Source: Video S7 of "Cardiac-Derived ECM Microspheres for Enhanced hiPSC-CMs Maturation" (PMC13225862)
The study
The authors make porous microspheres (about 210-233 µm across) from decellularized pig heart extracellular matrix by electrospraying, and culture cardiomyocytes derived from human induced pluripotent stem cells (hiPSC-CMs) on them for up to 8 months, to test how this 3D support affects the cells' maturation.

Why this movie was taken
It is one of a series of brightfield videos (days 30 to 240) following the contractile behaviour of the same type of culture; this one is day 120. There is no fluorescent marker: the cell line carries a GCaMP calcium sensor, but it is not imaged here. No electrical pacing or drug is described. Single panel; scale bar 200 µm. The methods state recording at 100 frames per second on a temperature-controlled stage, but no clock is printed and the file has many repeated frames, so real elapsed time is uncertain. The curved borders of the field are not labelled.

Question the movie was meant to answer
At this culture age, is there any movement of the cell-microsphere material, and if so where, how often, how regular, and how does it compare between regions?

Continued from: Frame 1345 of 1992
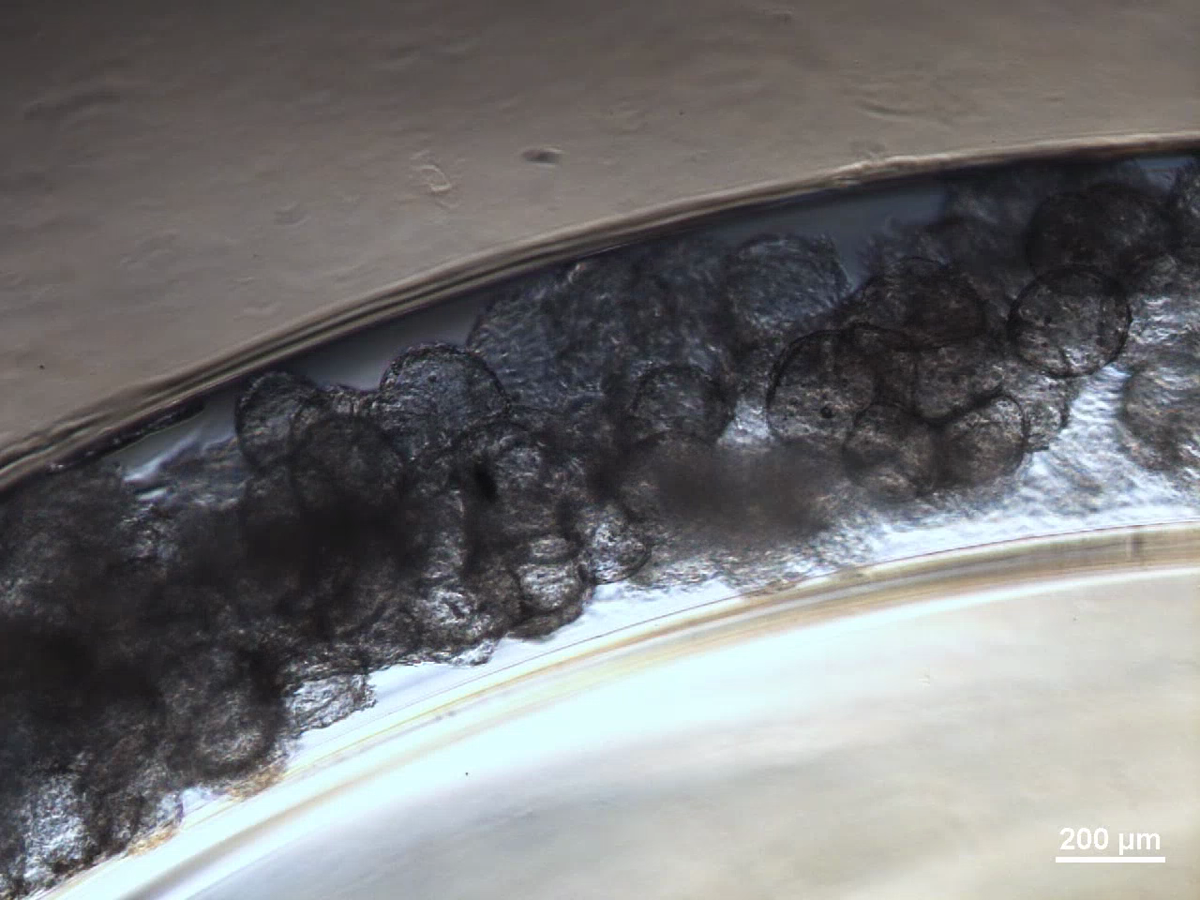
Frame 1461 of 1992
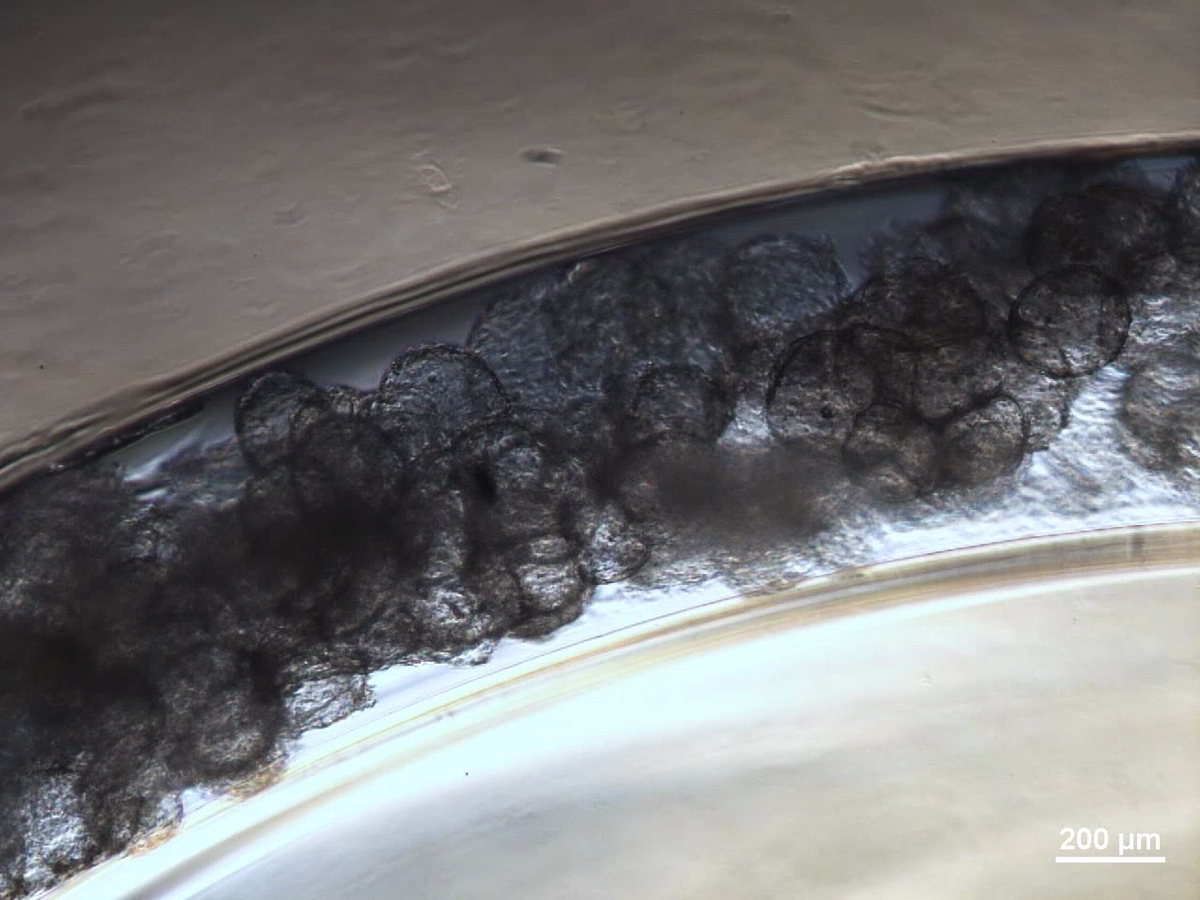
The cardiomyocytes beat once in this interval, at full strength, and otherwise rest. The pull starts at frame 1361 at the end of the band farthest from the sharply rimmed beads. It peaks around 1373 to 1381, when the bead nearest the outer border is drawn about 15 µm toward it, the lobed beads about 14 µm and the ragged tissue edge about 11 µm. Frame 1384 already falls in early release, with the central beads still 7 to 10 µm out. By frame 1403 they are within about a micrometre of rest and they stay there through frame 1461, while both borders hold still.

The onset comes about 155 frames after the last, within the usual spread, so the regular spontaneous rhythm continues without weakening. The sharply rimmed beads are drawn about 7 µm toward the inner border, are still there at frame 1384, keep about 2 µm at frame 1403 and are at rest by frame 1461. Their changed look at the end is simply their relaxed state. They share each beat and let go after the centre does.

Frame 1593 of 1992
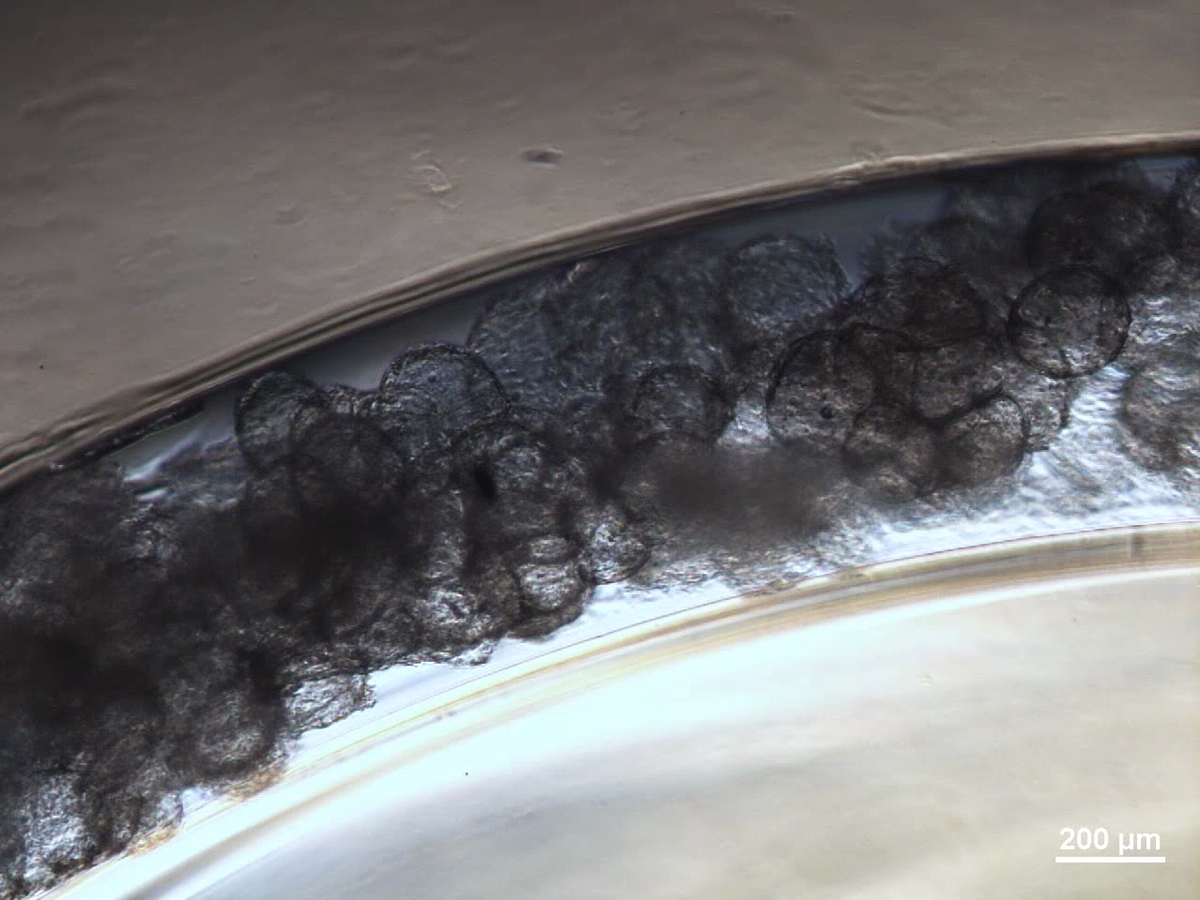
The cardiomyocytes beat once, about midway through this interval, and rest before and after it. At frame 1505 only the end of the band farthest from the sharply rimmed beads has clearly moved, about 2.5 µm toward the central cluster. By frames 1517 to 1527 the bead nearest the outer border is drawn about 16 µm toward it, the lobed inner beads about 14 µm and the tissue edge about 11 µm. By frame 1549 they are within about 2 µm of rest and later settle fully, while both borders hold still. The ragged flap farther along the inner edge moves about 7 µm, partly along the band toward the central cluster, so the direction of pull varies with where active cells and attachments lie.

The onset follows the last by about 145 frames, continuing a regular rhythm probably set by the culture's own pacemaking cells, though not one that can be given in seconds. The sharply rimmed beads are drawn about 7 µm toward the inner border and still keep 3 to 4 µm at frame 1549. They share this beat too, again with a later release.

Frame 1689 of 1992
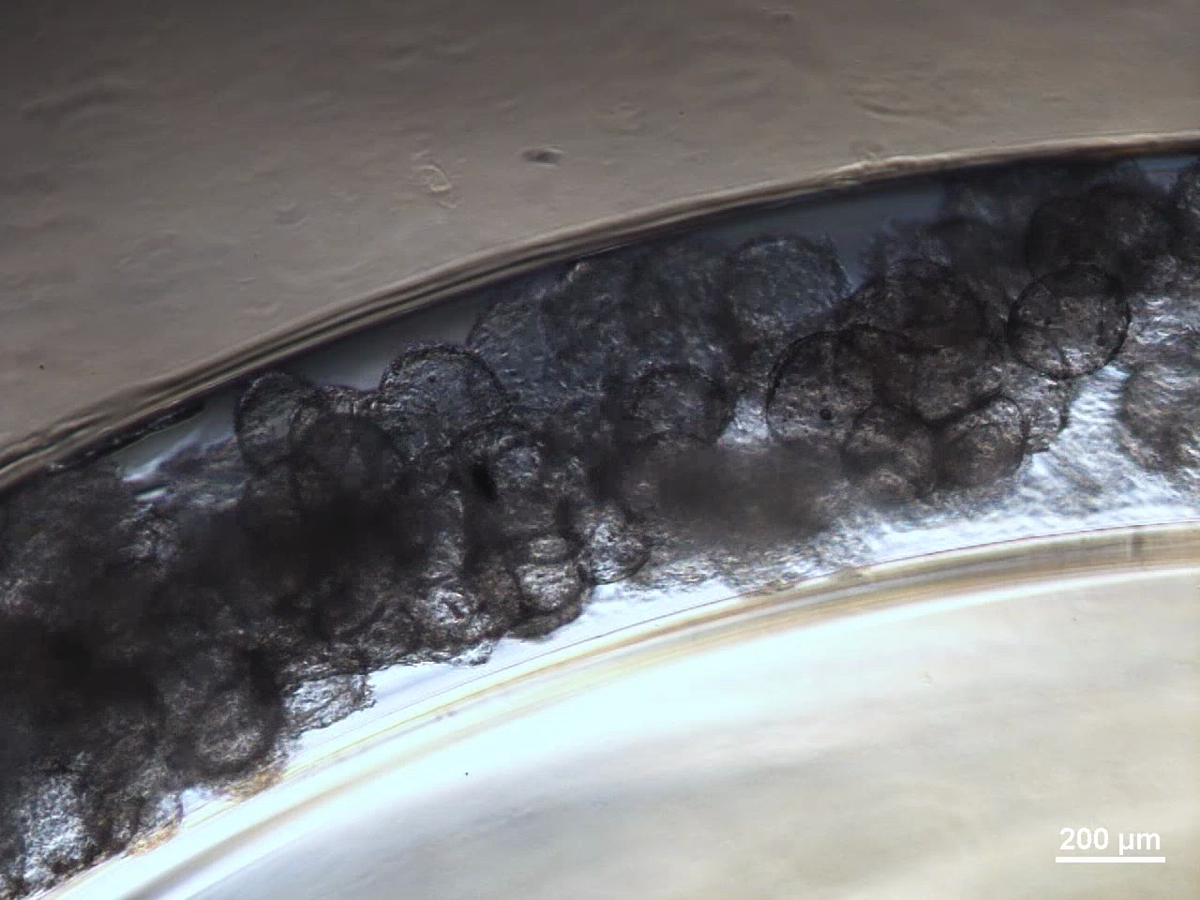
The cardiomyocytes rest through the first part of this interval, then beat once at full strength near its end. At frames 1653 to 1661 the end of the band farthest from the sharply rimmed beads has moved about 3.5 µm toward the central cluster, and the central beads have begun to follow by about 2 µm. By frames 1669 to 1673 the bead nearest the outer border is drawn about 14 µm toward it, the lobed beads about 12.5 µm and the ragged tissue edge about 10 µm. By frame 1689 they are within about a micrometre of rest, while both borders stay fixed.

This beat starts about 148 frames after the last, as the rhythm predicts, so excitation was neither weak nor skipped. The sharply rimmed beads first shift nearly 4 µm along the band, then reach about 7 µm toward the inner border around frame 1677, and still keep about 2 µm at frame 1689 when the centre has almost recovered. They follow the same beat with the same late release, which may reflect later excitation or slower mechanical recovery.

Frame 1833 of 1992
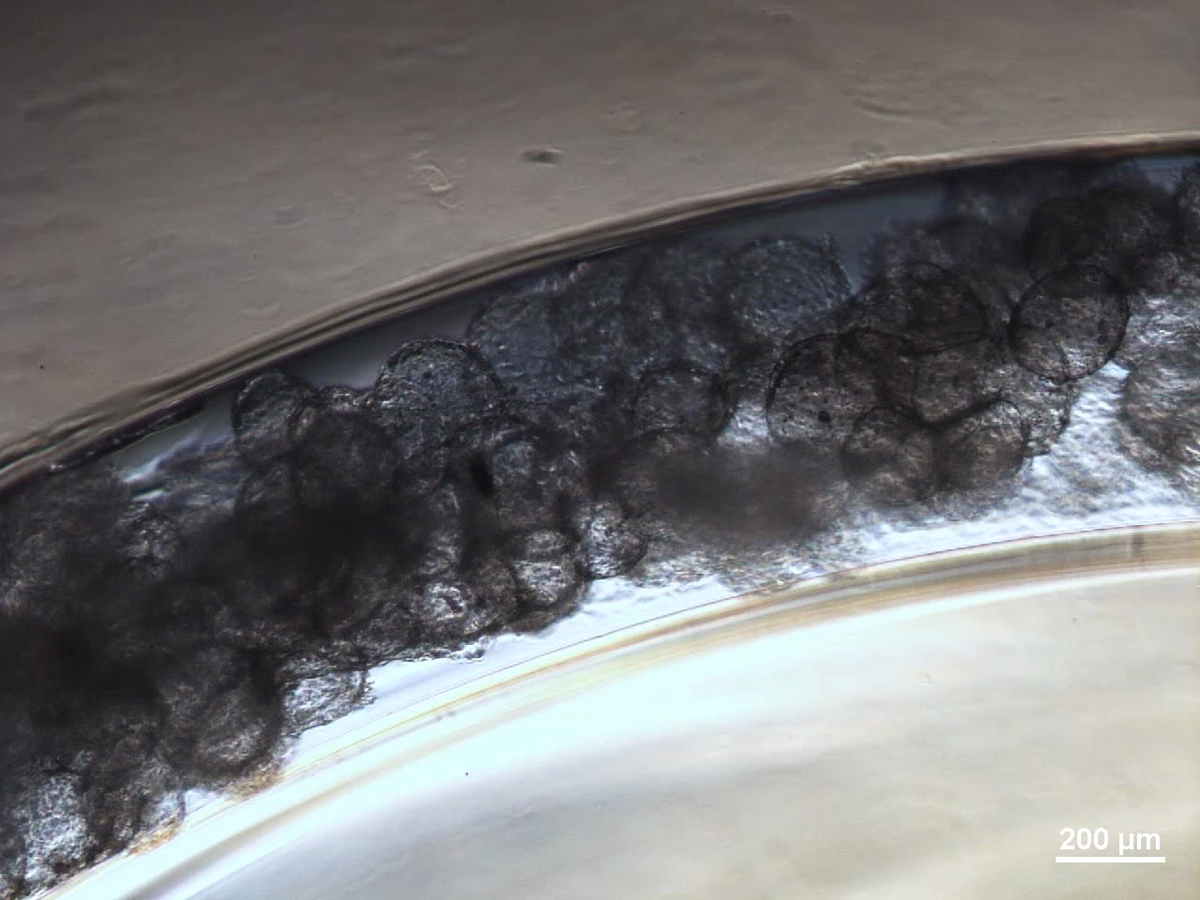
The cardiomyocytes rest through most of this interval and are caught just past the peak of a beat at its end. At frames 1801 to 1809 the end of the band farthest from the sharply rimmed beads has moved about 3 µm toward the central cluster, while the outermost bead is still near rest. By frame 1813 the bead nearest the outer border is drawn about 15 µm toward it, the lobed beads about 14 µm and the ragged tissue edge about 11 µm. By frame 1833 these have eased to 9 to 11 µm while the pull along the band, away from the sharply rimmed group, persists. The far end has given back about half of its movement. Both borders stay fixed.

The onset follows the last by about 148 frames, so the regular spontaneous rhythm continues. The sharply rimmed beads are at full displacement, about 7 µm toward the inner border, which explains their altered rims and shifted dark spot. Release thus begins at the far end, then in the centre, while the sharply rimmed group is still pulled. Spreading excitation or passive delay could both give this order.

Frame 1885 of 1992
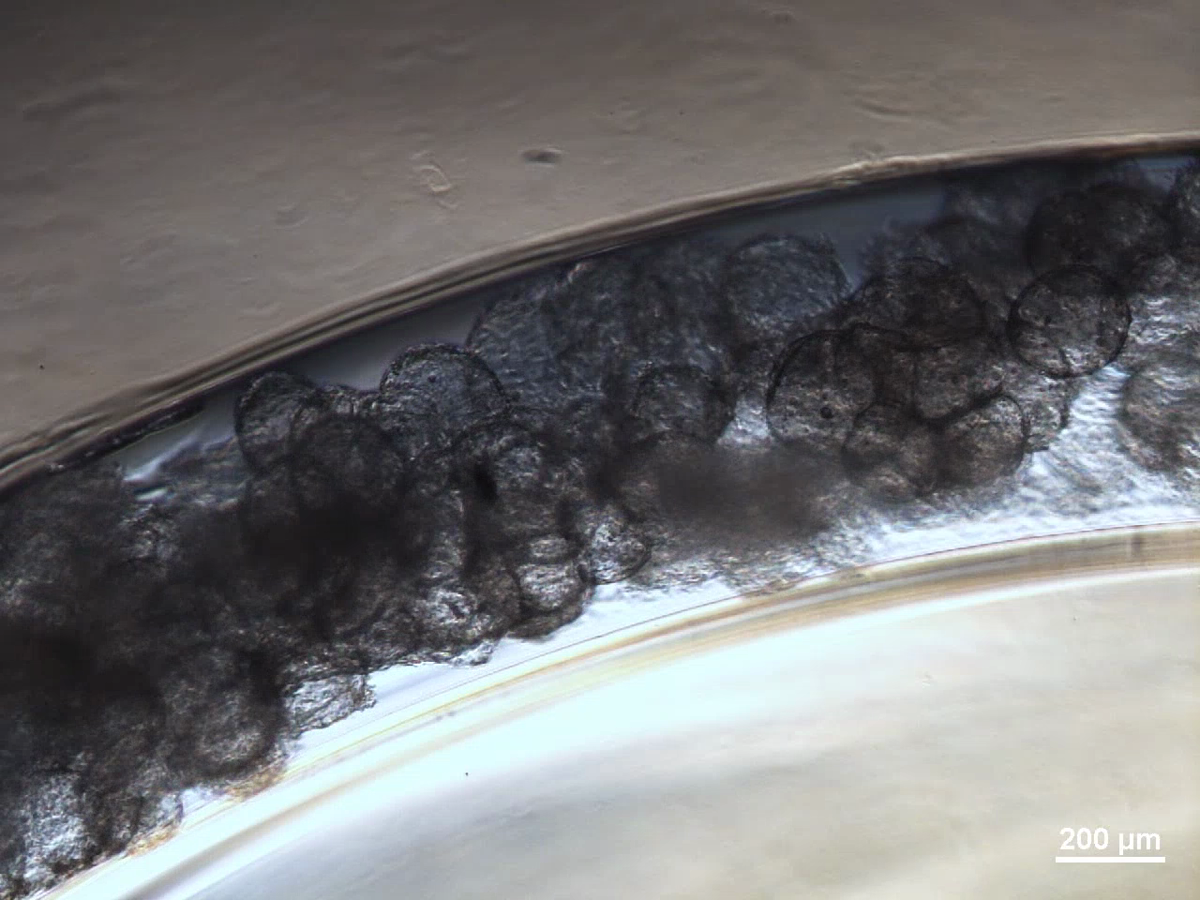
The cardiomyocytes complete the release under way at frame 1833 and then rest. By frame 1850 the bead nearest the outer border, the lobed inner beads and the ragged tissue edge have dropped back 9 to 11 µm toward the inner border and slid back along the band to within about a micrometre of rest. All hold there through frame 1885, while both borders stay fixed. This quick return and hold fits relaxing cells, probably clearing calcium, and elastic recoil of the linked matrix.

The sharply rimmed beads also go back to rest, but the other way and later. They move toward the outer border, still keep nearly 3 µm of their 7 µm pull at frame 1850 and are within about half a micrometre of rest by frame 1885. The dark spot rides with its bead, returning about 3 µm toward the outer border. Simple sliding of the whole band as one block is therefore excluded. Separate shortening of cells in each region would explain the opposite, delayed motion, although bending of a passively pulled chain of beads remains possible. Brightfield cannot establish electrical coupling.

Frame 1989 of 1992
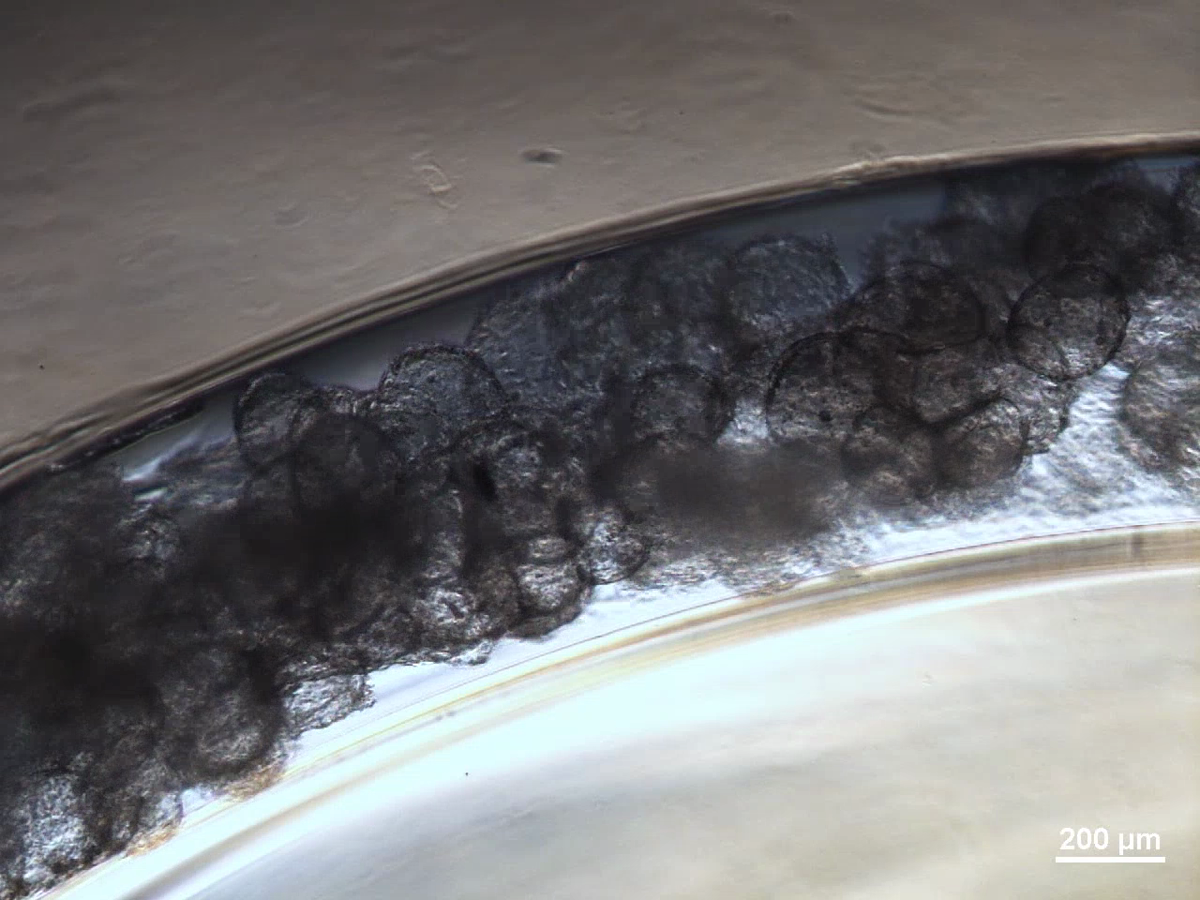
The cardiomyocytes beat once more, late in this interval, after a long rest. At frame 1953 the end of the band farthest from the sharply rimmed beads has moved about 2 µm toward the central cluster, while the other regions are essentially still. By frames 1965 to 1973 the bead nearest the outer border is drawn about 15 µm toward it, the lobed beads about 14 µm and the ragged tissue edge about 11 µm. By frame 1989 they have lost this outward pull, with about 2 µm of sideways pull along the band remaining, while both borders stay fixed.

The onset follows the last by about 150 frames. This is the fourteenth evenly spaced beat, all of similar size, so the spontaneous rhythm is regular, although repeated frames still prevent a rate in seconds. At frame 1885 the sharply rimmed beads were at rest. At frame 1989 they are still about 5 µm toward the inner border, and the dark spot about 3 µm, so they are partway through the same beat and relax last. Independent beating there has no support. Later excitation and slower mechanical release remain open as causes of the delay.

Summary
Cardiomyocytes gripping the matrix beads rest, shorten for a moment, then relax, and the linked tissue recoils to the same place. Tracking shows 14 beats, starting near frames 25, 173, 321, 461, 613, 773, 913, 1057, 1205, 1361, 1505, 1653, 1801 and 1953. In each, the central cluster is drawn toward the outer border: the outermost bead by about 15 µm, the lobed inner beads by about 14 µm and the ragged inner edge by about 11 µm. The pull takes roughly a sixth of the cycle, measured at half its height. The borders drift by no more than 1 to 2 µm over the whole recording.

No cycle is skipped, and no beat is clearly weak. The sharply rimmed beads take part in every beat, moving about 7 µm toward the inner border, opposite to the centre. Between beats all regions are still.

With no pacing described, pacemaking cells in the culture probably set the rhythm. In human stem-cell-derived cardiomyocytes, spontaneous firing depends on coupled calcium and membrane clocks [PMC13466060]. Brightfield shows only the resulting movement.

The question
The movie answers most of it. Movement is present in nearly all the tissue in view and largest in the central cluster. It is regular: 13 intervals at the leading end average about 148 frames, from 140 to 160. A new picture appears only about every 12 frames, so that spread is no larger than the sampling allows. A rate in seconds cannot be given. If the file really played at 100 frames per second it would be about 40 beats per minute, but the repeated pictures make that doubtful.

The regions beat one-for-one, with small delays. The end of the band farthest from the sharply rimmed beads tends to move first, clearly ahead of the outermost central bead at frames 1057, 1505, 1801 and 1953. The centre follows, and the sharply rimmed group lets go last, about 10 frames after the centre on average, or roughly one new picture. These delays are close to the sampling step in any one beat, but the order of release recurs in all 13 beats seen to finish.

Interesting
1. The ordered delay along the band would fit excitation spreading from one end. Slower relaxation or viscoelastic lag in the sharply rimmed group could also contribute. I am fairly confident of the order of release, but not of its cause. GCaMP imaging at full speed, beside displacement maps of every distinct picture, would separate delayed calcium from delayed mechanics.

2. One-for-one beating does not prove electrical coupling. Separate cardiac spheroids that touched only a shared movable surface also came to beat together, probably through mechanical communication alone [PMC8313529]. Opposite movement in the two regions rules out a block sliding as one, and suggests active shortening in both, but a chain of linked beads could also bend. Blocking gap junctions, or cutting the bridge between the regions, would test this.

3. The beads regain nearly the same resting position after each beat, to within about half a micrometre, after a fast return and a slow tail. The construct therefore behaves elastically over this recording, with some viscous lag. Whether recoil comes from the beads or newly deposited matrix is a guess. Blocking contraction with blebbistatin would reveal any resting tension, and indenting bare and cell-covered beads would compare their stiffness.

